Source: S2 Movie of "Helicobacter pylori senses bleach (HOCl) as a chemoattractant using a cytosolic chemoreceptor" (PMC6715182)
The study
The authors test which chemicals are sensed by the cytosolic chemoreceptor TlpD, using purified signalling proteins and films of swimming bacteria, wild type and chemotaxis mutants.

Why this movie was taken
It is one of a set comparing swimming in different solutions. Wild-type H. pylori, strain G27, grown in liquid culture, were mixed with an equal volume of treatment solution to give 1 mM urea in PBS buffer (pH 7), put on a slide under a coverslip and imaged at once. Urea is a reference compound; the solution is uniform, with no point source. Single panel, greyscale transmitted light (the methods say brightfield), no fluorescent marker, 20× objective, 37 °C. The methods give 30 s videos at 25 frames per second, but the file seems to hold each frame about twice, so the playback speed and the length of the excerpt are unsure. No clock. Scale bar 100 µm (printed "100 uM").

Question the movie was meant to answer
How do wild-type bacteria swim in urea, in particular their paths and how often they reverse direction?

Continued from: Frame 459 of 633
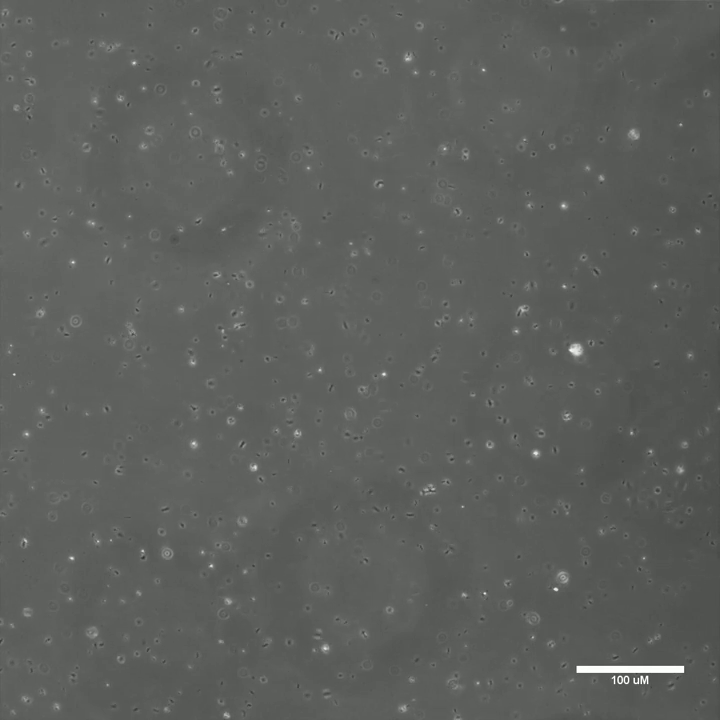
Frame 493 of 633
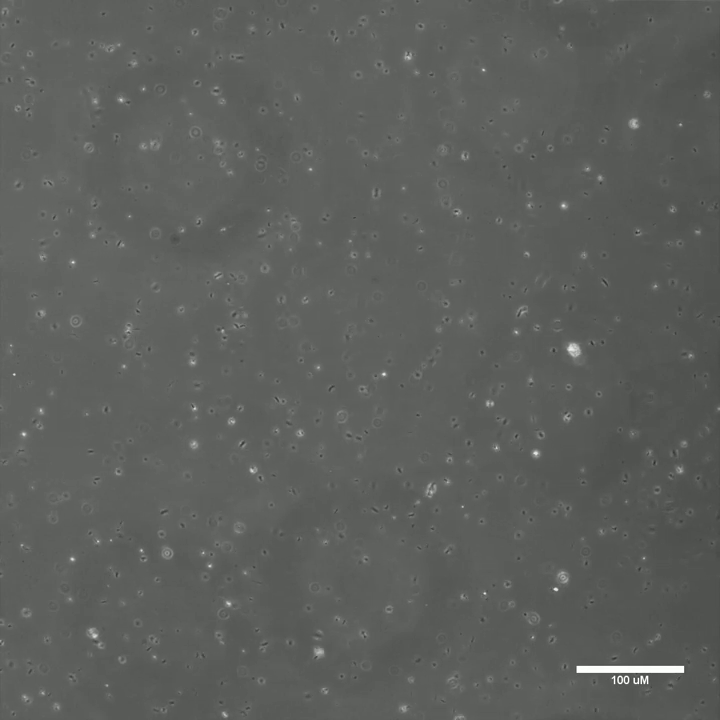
Single rods again show both a run and a reversal. Above and right of centre, a rod swims about 70 µm on a smooth path with its axis along its travel, and another to the right of the film covers nearly as much in the first half of the interval. Both fit steady flagellar thrust with low CheY-P, though without a visible flagellar pole I cannot tell forward from backward swimming. Near the lower edge, left of centre, a third rod covers about 40 µm, stops around frame 485 and backs up some 15 µm along the same line, a likely CheY-P-promoted motor switch.

The upper-right body holds still, moves about 10 µm farther from the largest clump mainly in mid-interval, then nearly stops. This stop-and-go motion is slower than free swimming, and attached swimmers probably pull it intermittently. The lower-edge clump shifts only about 7 µm sideways, without a steady course.

The rod group below centre swings from a nearly level row to nearly upright at the same site, further supporting off-centre thrust by attached cells. The population stays evenly spread.

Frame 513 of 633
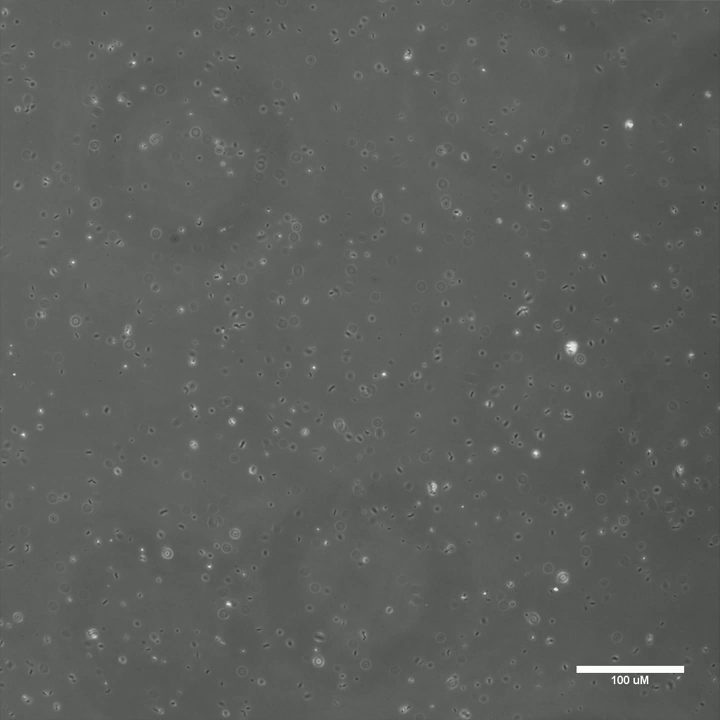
A sharp rod on the far right of the film, beside a bright body, reaches the end of an outward leg around frame 496, then backs up about 20 µm toward and past that body. Its axis stays along the path, so a CheY-P-promoted motor switch probably drives the return, although contact with the body could also disturb it. The interval is short, about 1 s on the 30 s timing, so few runs can be followed far.

The clump near the lower edge travels about 9 µm downward in the first half, then stops and becomes a ring while a striped body just above it stays behind. That body may be a neighbouring or detached cell. The leg averages roughly 20 µm/s, quick for a clump and a sign that more than diffusion moves it. It resumes its earlier downward heading and adds no convincing reversal.

The rod group below centre first spreads toward a neighbouring rod, then compacts at the same site, which again suggests rotation while attached. The upper-right body drifts only about 4 µm.

Many bodies sharpen together at the last frame from an encoding refresh, so their clearer rings are not evidence of cells swimming in depth.

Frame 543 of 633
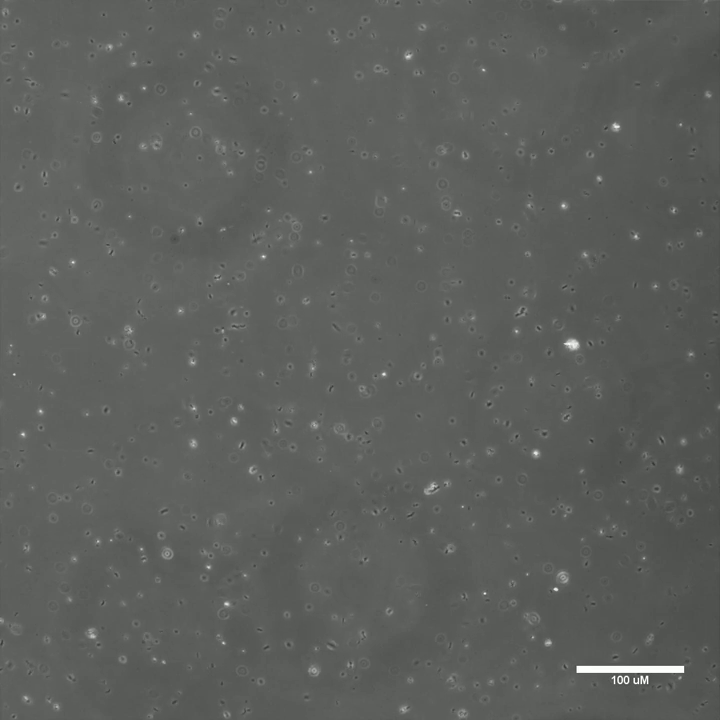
Reversals of single rods are again clear. Just beyond the largest clump, a rod swims slowly away from a bright body, stops around frame 517 and returns about 23 µm along the same line until it reaches that body. On the far right, the rod that backed up before also turns outward again around frame 515. Both keep their axis along the path, as a CheY-P-promoted motor switch would leave it. On the left of the film, two other rods each run about 70 µm without a stop, so low CheY-P runs continue in the same solution.

The upper-right body starts slowly, then moves about 12 µm in fairly regular steps, probably pulled by attached swimmers. The lower-edge clump extends its downward course by about 9 µm, without retracing. The largest clump flattens from an upright to a level outline in the first half, then holds it, with little net shift. It may have rotated or tilted under uneven pull, but its own outline could also have rearranged. The rod group below centre opens into a tilted row at its site.

The cells remain evenly spread in the uniform urea.

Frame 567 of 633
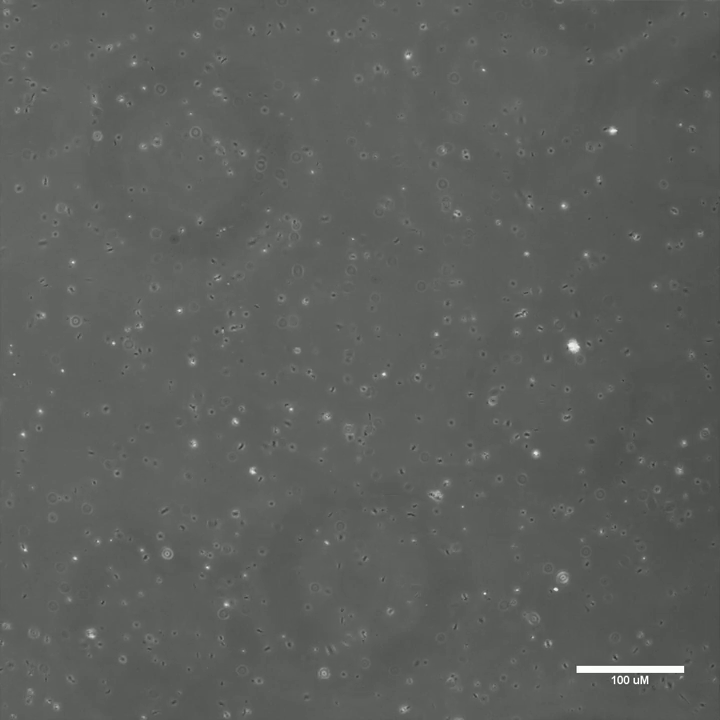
The bacteria mostly run in this interval. A sharp rod just right of the rod group below centre swims about 45 µm upward, and another in the upper-right film covers about the same distance with its axis along its path. Steady flagellar thrust, with CheY-P low at the motor, would produce both. Shorter back-and-forth movements occur elsewhere, but none is as clear as the earlier reversals.

Bodies out of focus move more slowly. Just below centre, one covers roughly 14 µm up and to the right without turning back, and a ring-shaped neighbour moves about 7 µm in a similar direction, mostly late. The sharp rods pass at several times their speed, so these are probably clumps or burdened cells. Because other bright bodies nearby stay fixed, the shared heading is probably coincidence or a local disturbance by swimmers rather than bulk flow.

The rod group below centre shortens from a tilted row to a level patch, then splays into an irregular star with little travel, again as expected if attached cells push off-centre. The largest clump becomes rounder in place, by rotating or rearranging. The upper-right body slows, drifting only about 5 µm.

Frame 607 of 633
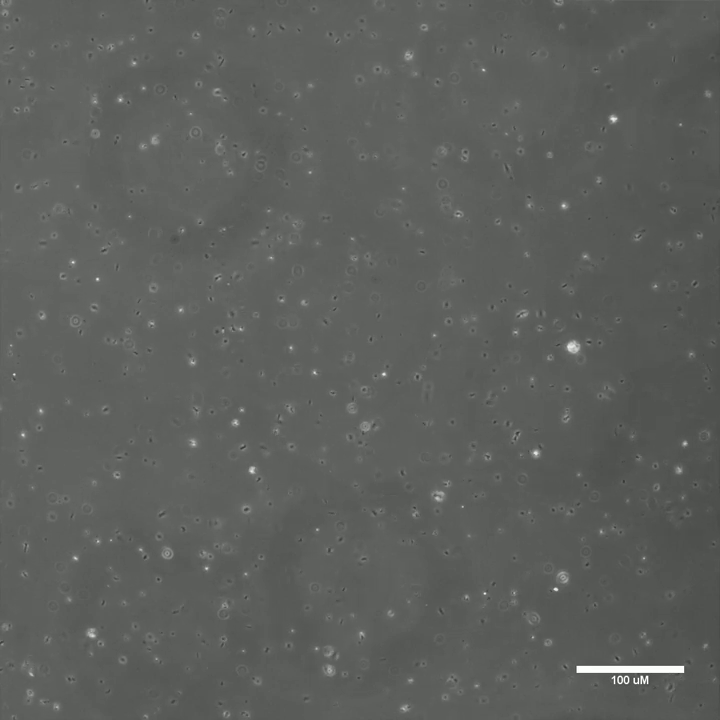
Long runs and a clear reversal again occur together. One rod swims about 90 µm from near the largest clump toward the right edge, and another nearly as far through the upper-middle film, both with axis and path aligned, as expected with low CheY-P. Below and right of centre, a third rod advances about 29 µm, stops around frame 599 and backs up along the same line, a likely CheY-P-promoted motor switch. Above and left of the largest clump, a slower rod covers about 22 µm without turning back.

Just below centre, an out-of-focus body glides about 25 µm in fairly even steps, and a second ring beside it moves about 17 µm the same way. Their shared heading was also seen earlier, so a local disturbance is possible. A film-wide flow is unlikely, because the largest clump hardly shifts and swimmers elsewhere head in other directions at the same time.

The upper-right body moves about 10 µm farther from the largest clump, mostly late, fitting intermittent towing. The even spread persists.

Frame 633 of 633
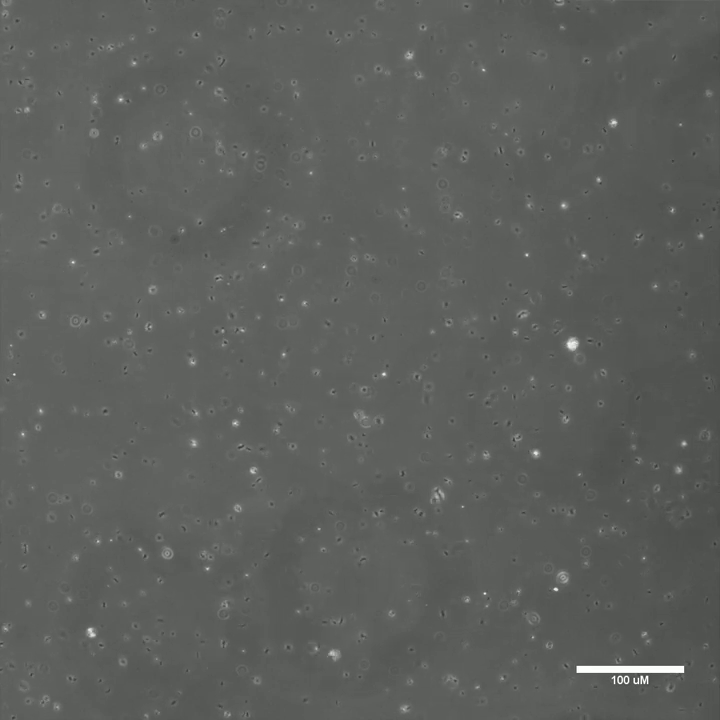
The film ends with cells still running and still reversing. The rod that backed up below and right of centre reverses once more around frame 618, about 0.9 s after its previous turn on the 30 s timing, its axis close to the path each time. Left and slightly above the largest clump, an out-of-focus cell also comes down, turns around frame 610 and goes back up. CheY-P-promoted switching is the likely cause of both. Two other rods run more than 50 µm without a stop.

The out-of-focus bodies just below centre, the pair seen gliding together earlier, now converge. The upper-left one holds at first, then moves about 9 µm toward its neighbour, which shifts 3 to 4 µm to meet it, and their rings overlap. Opposed motion is not what one local current would give, so independent swimming or towing fits better.

Near the lower edge, the clump is pulled about 16 µm upward, mostly in the first half, to meet another body. The rod group below centre opens from a compact patch into an upright, splayed bundle without leaving its site, again fitting attached cells exerting torque.

The population remains evenly spread, as uniform urea predicts.

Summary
Wild-type *H. pylori* swim by rotating polar flagella. From other work, CheA activity sets CheY-P, which promotes reversals, and attractants such as urea should lower it. Here urea is uniform, so cells have no gradient to follow, and the population stays evenly scattered from frame 1 to frame 633.

Three kinds of behaviour persist throughout. Free sharp rods swim fast, with the body axis along straight or gently curved paths; many runs exceed 50 µm, and one cell covers over 220 µm without a stop (329–417). Single rods also stop and back up along the same line, from the first interval (frame 31) to the last (near 618). Many other cells hold their sites, probably stuck to the glass. The median straight run advances about 2.7 µm per new image. That is about 29 µm/s if the file spans the full 30 s recording, but about 70 µm/s at 25 new images per second, so the longer timing is more plausible.

Bright clumps travel more slowly, in stops and changing directions, probably towed by attached swimmers or pushed by passing ones. The rod group below centre reorients with little travel. CheY-P itself is never visible.

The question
The movie largely answers it. In urea, wild-type cells mix long smooth runs (43–97, 159–197, 329–417) with true reversals of single rods (clearest at frames 31, 83, 123, 373, 485, 517 and 599). Some cells turn again within half a second to a second (129–159, 235–291), others go several seconds without a turn.

Counting reversals with both legs over 6 µm gives about 2.7 per 100 new images of tracked swimming, roughly 0.3 per second on the 30 s timing. The same count gives none in the *cheA* film in buffer, so the turns need the chemotaxis pathway, and about 3.5 per 100 in the wild-type buffer film. The urea value is lower, as an attractant predicts, but these are single films of different cell density, and short legs are missed. From other work, 20 mM urea cut reversals about sixfold in another strain [PMC7834020]. Replicate films with denser time sampling would settle the size of the effect at 1 mM.

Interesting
1. Cells in the same uniform urea differ: some shuttle over 15–30 µm while others run past them for 100 µm or more. CheY-P may differ between cells, or each cell may pass through quiet and active spells. My confidence that the difference is real is fairly high, its cause unknown. Long tracks of single cells with a CheY-P reporter would test this.

2. Clumps probably carry working swimmers. The upper-right body ends about 40 µm from its start, while the largest clump hardly shifts. I am fairly confident the movement is active, less so that it is towing, because free swimmers could also push clumps. Flagella-labelled cells and a non-motile mutant would help.

3. The rod group below centre tilts one way over 331–385 and turns back at 385–417. Off-centre thrust from attached cells could exert such torque and might report motor switching. My confidence is low to moderate, since changes in tilt or a different cell pushing could mimic it. Fast, high-magnification imaging of wild type and a *cheY* mutant would show whether its turning changes sense without switching.

